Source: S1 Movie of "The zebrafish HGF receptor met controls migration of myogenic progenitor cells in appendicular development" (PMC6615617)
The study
The authors used CRISPR/Cas9 to mutate met, which encodes the receptor for hepatocyte growth factor (HGF). They ask what the gene does in migratory muscle progenitor cells, which leave the somites (the blocks of embryonic tissue that form trunk muscle) and give rise to muscles elsewhere, including those of the paired pectoral and pelvic fins.

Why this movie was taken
It films fin movement in a met+/+ (wild-type) zebrafish at 3 days post fertilization (dpf). It is the reference for a matching movie of a met-/- mutant of the same age. It is a single-panel colour movie of a whole animal under low magnification, with no labels. The paper names no fluorescent marker for this movie, so colours should not be read as reporters. The pectoral fins are the paired fins of interest. The frame interval, playback speed, scale and whether the fish was stimulated are not stated; there is no printed clock or scale bar.

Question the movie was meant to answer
How does a wild-type zebrafish at 3 dpf move its pectoral fins, and what does the rest of the body do meanwhile?

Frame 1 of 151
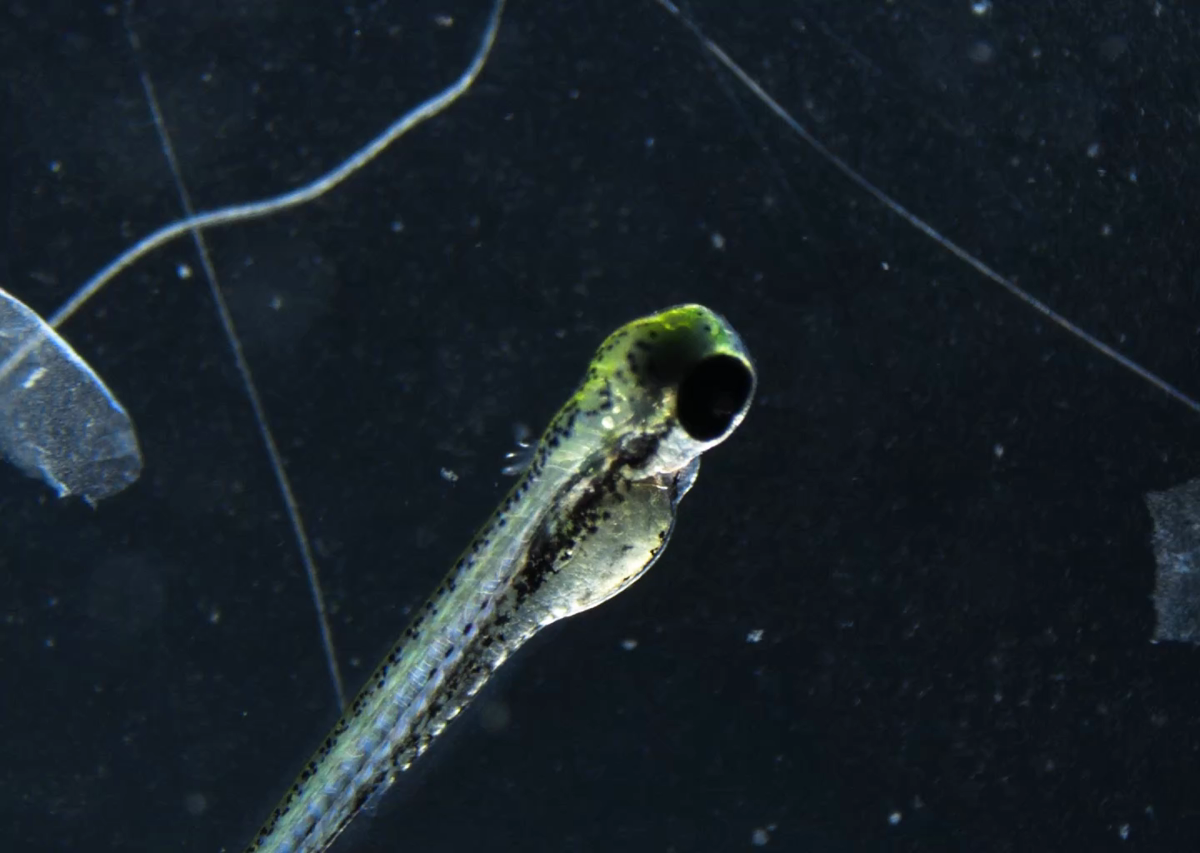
This wild-type larva has the motor system the movie is meant to test: a pair of pectoral fins just behind the head, and segmented trunk muscle that bends the body. Each larval pectoral fin is a thin fold around a cartilage disc, with opposed abductor and adductor muscles driven by motor neurons of the hindbrain-spinal cord junction and anterior spinal cord. From other work, those fin muscles descend from progenitors that leave the anterior somites and enter the fin bud, where HGF is a likely guide acting through Met; trunk muscle forms in place from the somites. Fin movement independent of trunk movement would therefore show working migratory-lineage muscle and its innervation, giving the baseline for the met mutant.

At the moment the larva appears to be at rest, its visible trunk straight with no swimming bend, although one frame cannot establish stillness. It lies largely on its side, one dark eye facing us, probably because the swim bladder is not yet inflated at this age. It still carries a large yolk, its food supply, and melanophores line the back and flank. Neither fin is clearly resolved: faint bright streaks beyond the back, behind the head, could be a fin edge or debris.

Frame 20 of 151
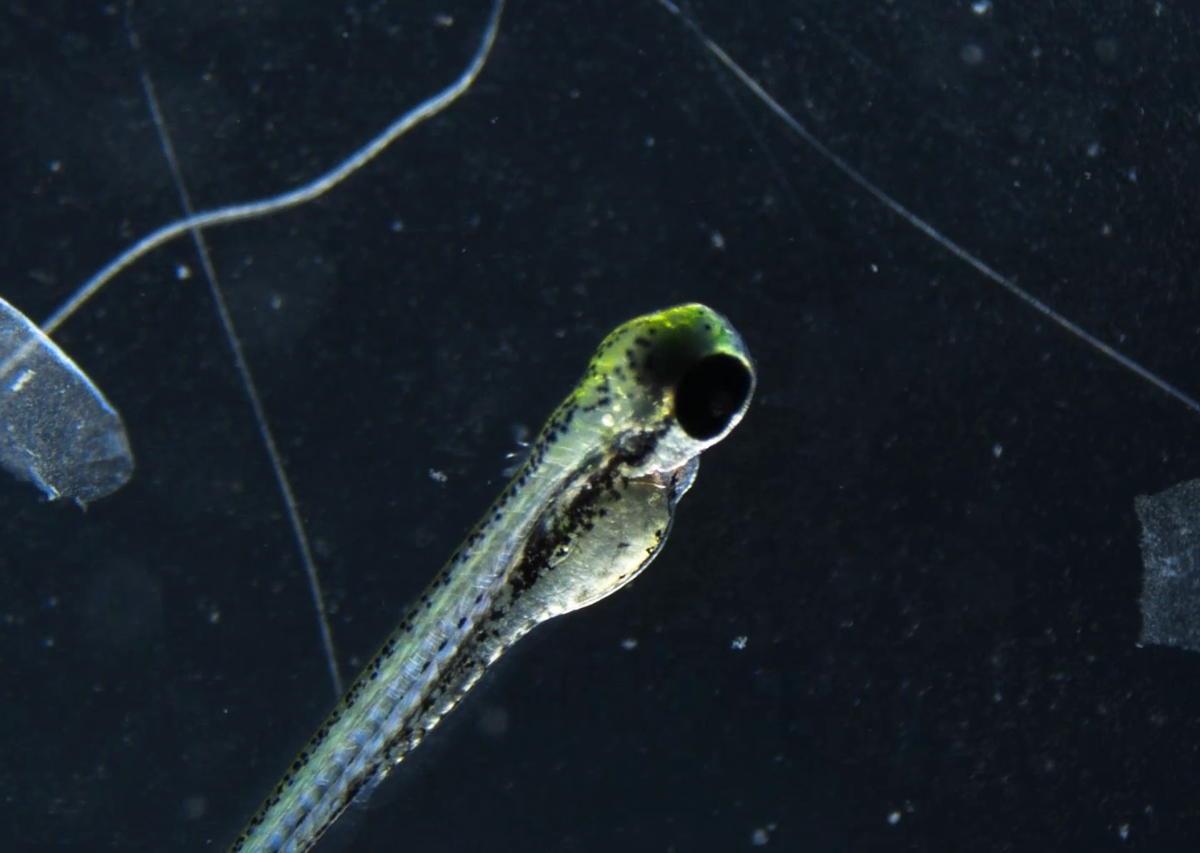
The larva's motor system stays quiet over this interval: neither the fin muscles nor the trunk muscle produces a visible stroke. The trunk keeps its straight line and swings only slightly and slowly, the tail-ward part shifting while the head stays almost in place. Loose particles and fragments in the water drift the same way, so a weak current probably turns the fish passively. A swimming bout would instead send alternating left-right bends down the somites.

The streaks beyond the back, behind the head, hold their place against the body while a nearby free particle drifts. They are therefore probably attached to the fish, which makes a fin edge somewhat more likely, though stuck debris is still possible. They do not sweep out and back, so they give no evidence of a beat.

Intermittent movement is normal for larvae of this age, so this pause says nothing against working fin muscle. It gives a resting baseline, although strokes falling between the sampled frames could be missed.

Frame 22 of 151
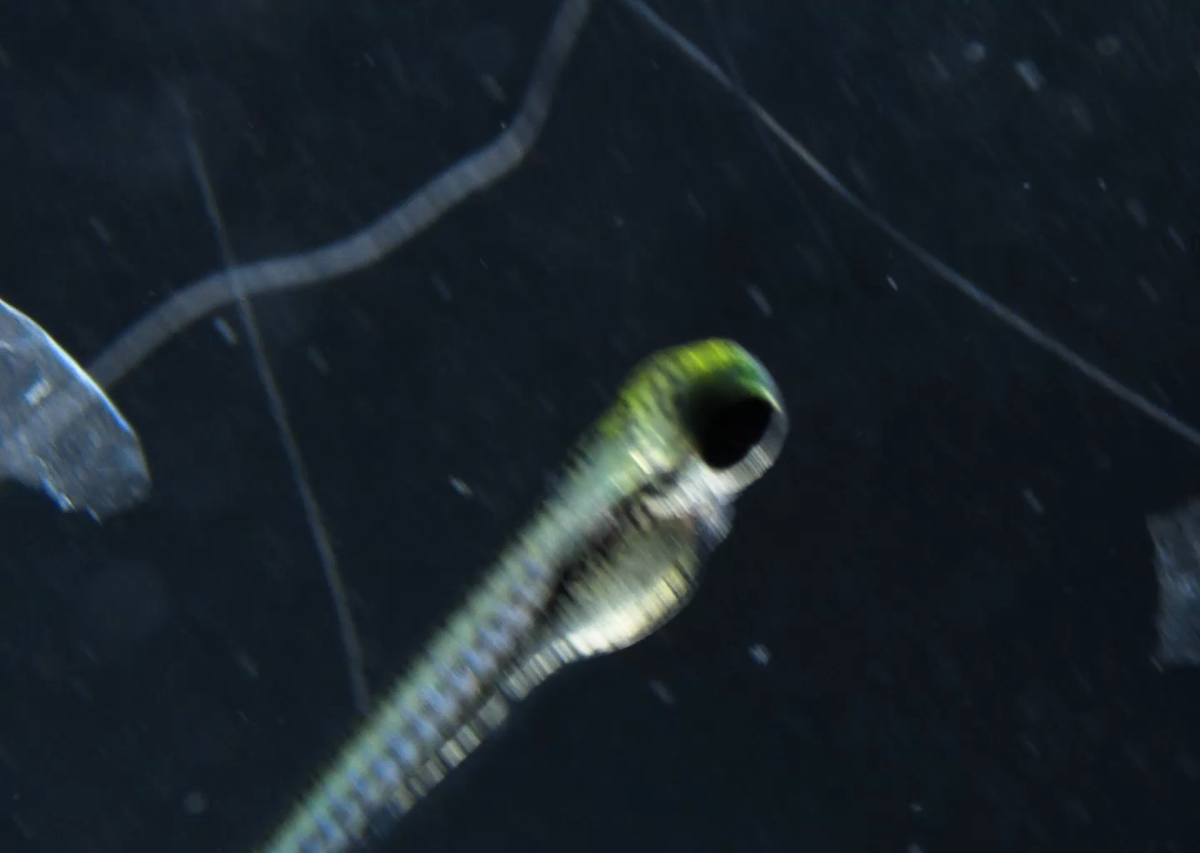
The larva is being carried passively, not swimming. Its whole body shifts sideways, belly-first, with the trunk still straight, while fibres and scratches at widely separated places all shift together by the same amount. The dish itself is therefore probably being pushed. The larva starts late and has so far covered just over half the distance the dish has, as expected of a body suspended in water that lags behind its container. Trunk muscle is a poor explanation: the somites on either side bend the body left and right to drive it forward along its axis, whereas this movement runs from back toward belly.

The larva shows no clear response to the disturbance. Flow and acceleration can excite lateral-line and inner-ear hair cells, which can trigger a Mauthner-type escape, but no escape bend is visible so far. That evidence is limited: because the fish lies largely on its side, bending would be partly toward or away from us, so the earlier notes relied too heavily on the straight outline.

The possible fin edge is lost in motion blur, so fin muscle activity cannot be judged here.

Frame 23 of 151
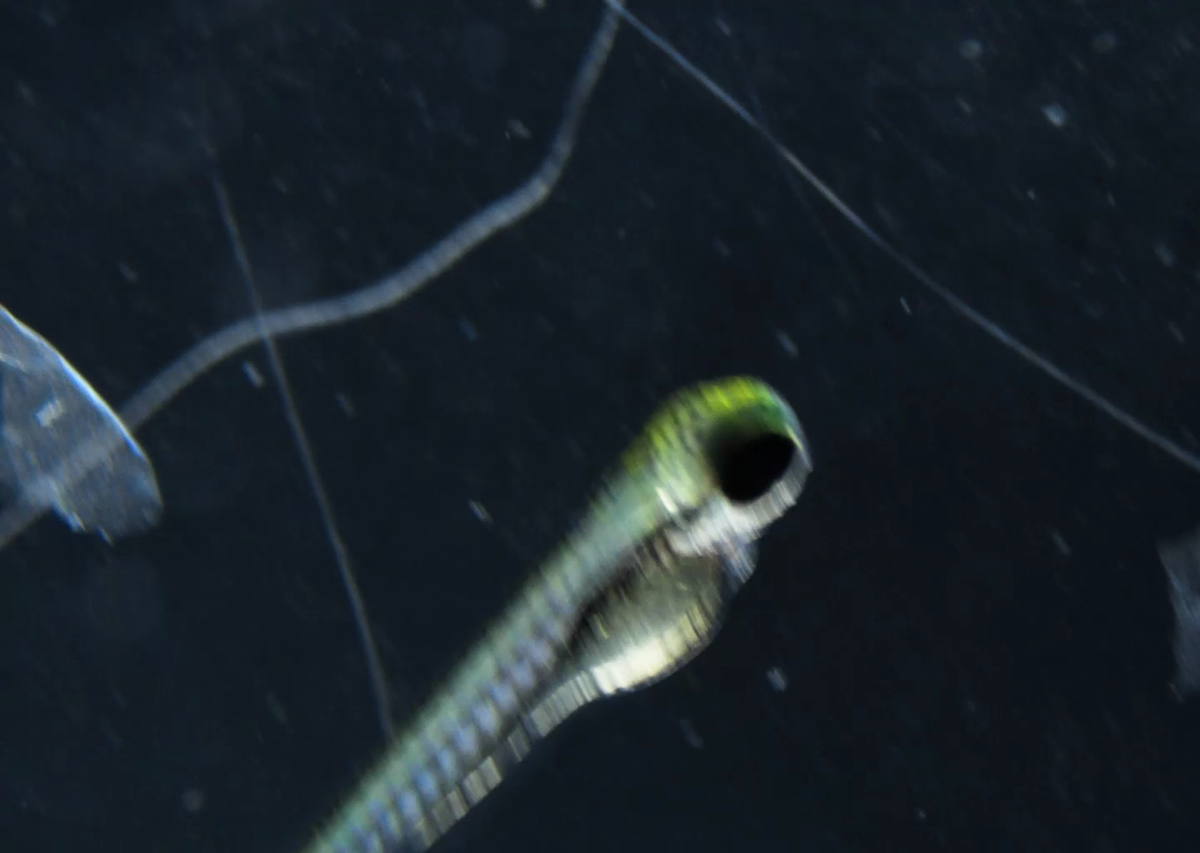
The larva still makes no visible stroke of its own; it is carried further belly-first as a rigid unit. Eye, yolk and trunk move together by about the same amount, with no visible change in the angle between head and trunk, so neither a somite-driven bend nor a recoil of the head is apparent. The fibres and many nearby particles travel the same way over similar distances, while a few out-of-focus spots stay put. Those are probably outside the moving water, which favours the dish being moved or the water surging over any propulsion by the fish.

A larva travelling with its surrounding water feels little flow along its skin, so its lateral line may be only weakly stimulated, although the inner ear could still sense acceleration. The lack of a visible escape bend is therefore no sign of a sensory or motor defect, and a bend toward or away from us could be missed. Motion blur still hides the pectoral fins, so their muscle activity remains untested here.

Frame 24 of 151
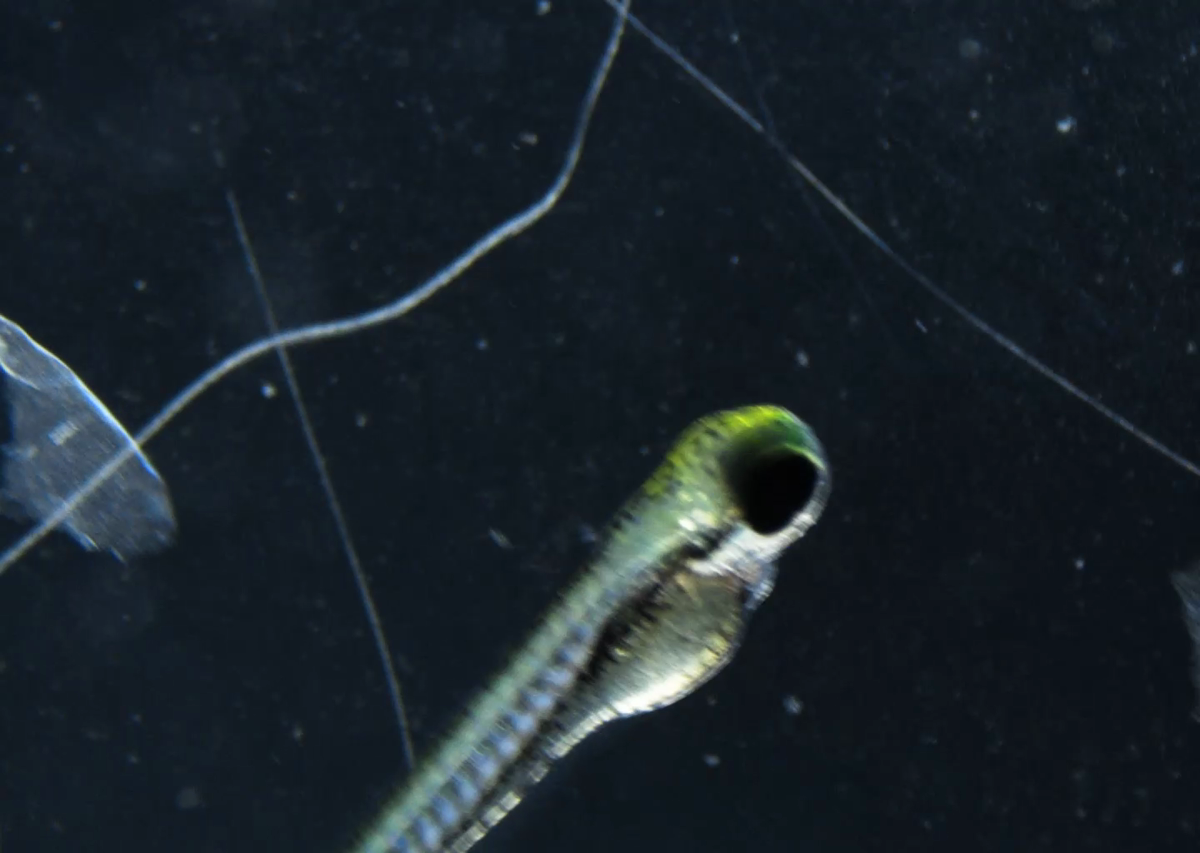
The larva is still being carried, and neither trunk nor fin muscle produces a recognisable stroke. Head, yolk and visible trunk move belly-first together by a similar amount, and the trunk keeps its line, so the somites are not visibly bending the body.

The dish is now stopping before the larva does. Fibres and scratches have sharpened and move about half as far as the head, while the larva is still smeared along the direction of travel. The larva is therefore probably coasting with water that keeps flowing after its container slows, the counterpart of the lag it showed when the push began. Its own push is less likely, because nothing drives it along its body axis, although a bend toward or away from us could be missed.

The smeared particle lying off the back is the one that drifted freely before, so it is debris. A faint smudge now lies much closer to the back, behind the head, where the attached streaks were seen earlier; it could be a pectoral fin edge, but abductor and adductor activity remains untested.

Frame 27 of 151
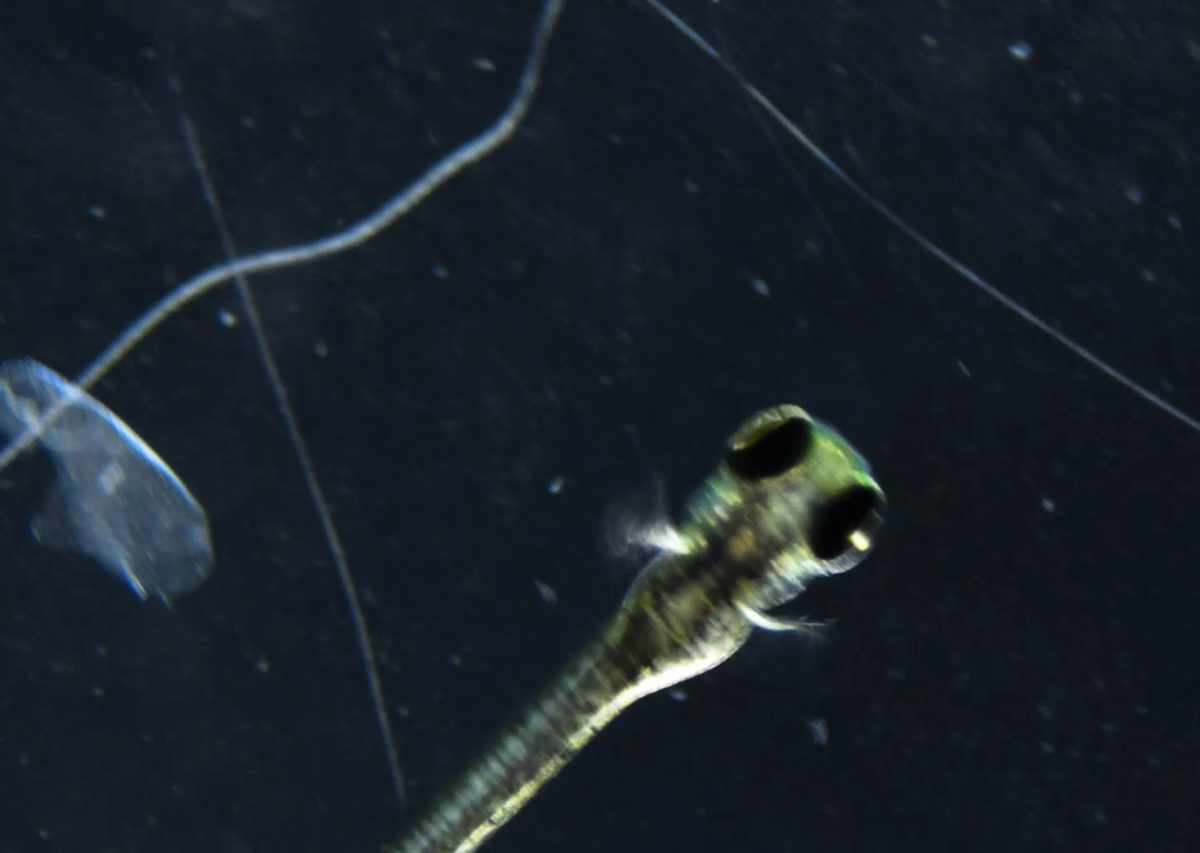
The larva now beats its pectoral fins and rolls from its side to a back-up posture, the first clear fin activity in this movie. The fin on the hidden side already stands out from behind the head at frame 25, before the second eye shows, and by frame 26 it smears into a fan with repeated edges and a sharper base, so it is sweeping relative to the body. It emerges where the faint attached streaks lay in frames 1-20, so those were probably its margin. The partner fin is blurred at first, then a sharper curved blade, so the two probably differ in speed or phase.

The visible trunk stays nearly straight, so fin abductors and adductors can act without an obvious somite-driven bend. The dish changes direction at the same time: its fixed marks travel more than half the way back by frame 27, while the larva still moves on. Shearing water could therefore have turned the body. A righting response to otolith input from the inner ear, with the fins supplying torque, is also possible. The abrupt reversal may have evoked the fin beating itself, but one coincidence cannot show that.

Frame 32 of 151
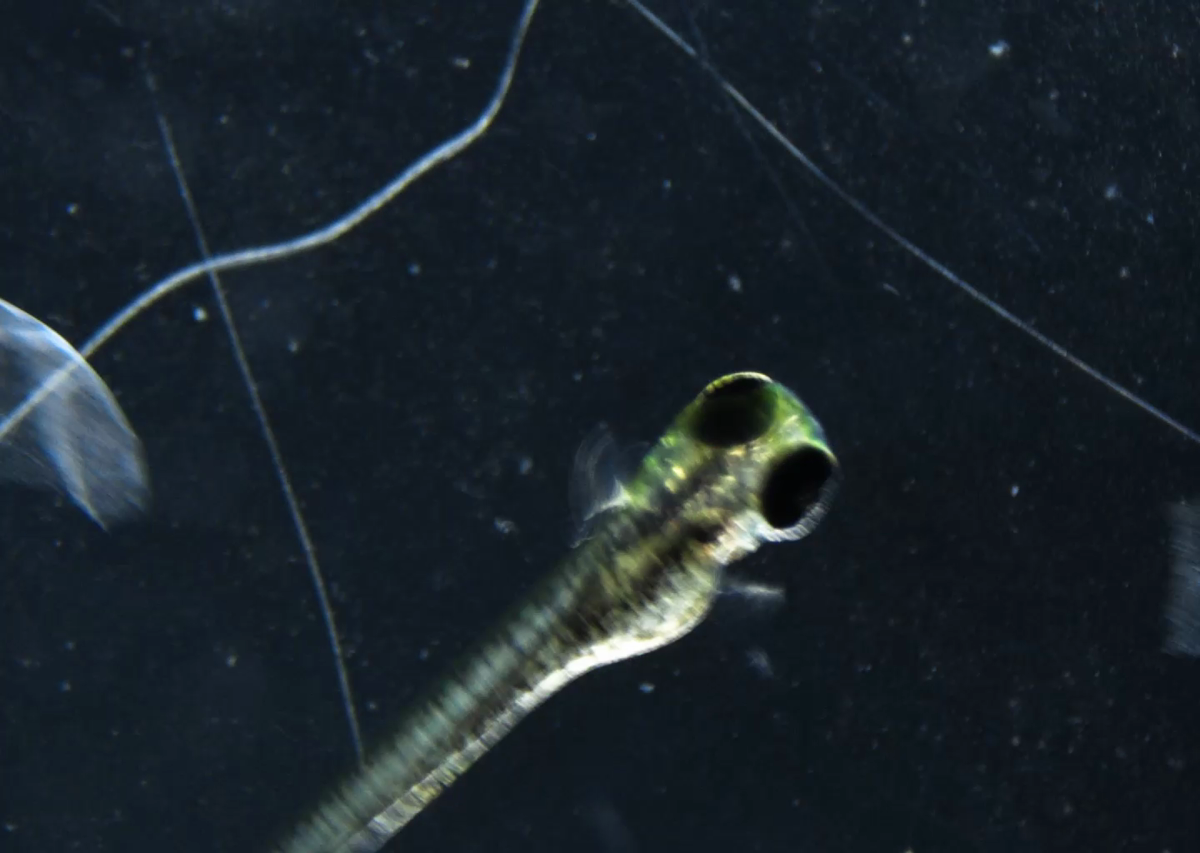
The larva keeps its pectoral fins working while its body rocks about its long axis. It rolls on past back-up until the yolk bulges toward the opposite flank, then rolls back so the belly returns to its first side. The trunk in view stays straight throughout, so somite muscle is not visibly driving this.

The clearest fin evidence comes at the turn of the roll: eyes and individual melanophores are momentarily sharp, while the fin on the back side of that roll is still a faint fan. The fin is therefore moving relative to a nearly still body, probably by alternating abductor and adductor contraction. By the end, the opposite fin shows repeated arcs again. The strokes are too fast for these frames to give a beat rate or left-right phase.

A loose membranous fragment shifts one way and back in step with the larva, so surging water probably does much of the rocking. That weakens my frame 27 suggestion of righting: the back-up posture was only passed through.

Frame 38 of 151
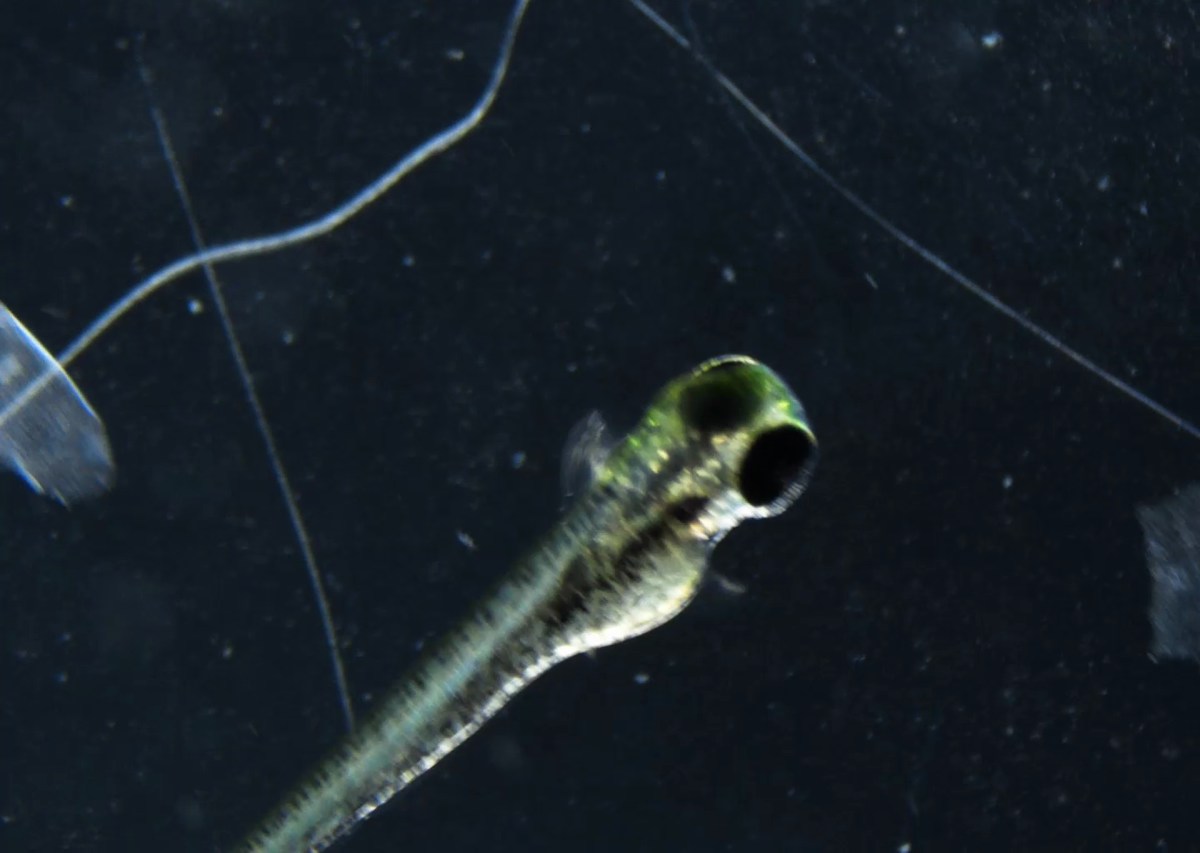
The larva beats both pectoral fins while its trunk stays almost still, so fin abductors and adductors are working without visible somite-driven bending. For most of the interval individual melanophores on the flank are sharp, yet the back-side fin changes from a blurred fan to lying close to the body, then to a thin curved blade and a fan again. The belly-side fin first stands out, then curls and drops from view as its partner fans out, and partly reappears by the end.

These opposed positions suggest left-right alternation, which refines my frame 32 note, although the side-on view and sparse sampling leave phase and rate uncertain. In other work, larval fins alternate during slow swimming with trunk bending, and can also beat in alternating bouts without the trunk, although this is uncommon in normal conditions (PMC4097112). The beating here produces no clear forward progress. In that work the larval fins add little to thrust or to roll and yaw stability in slow swimming and instead stir water near the skin, probably for gas exchange; the same function is likely here but untested.

At the end the body blurs as it shifts toward its back, and loose fragments move the same way, so another water surge is likely. The tail tip is out of view.

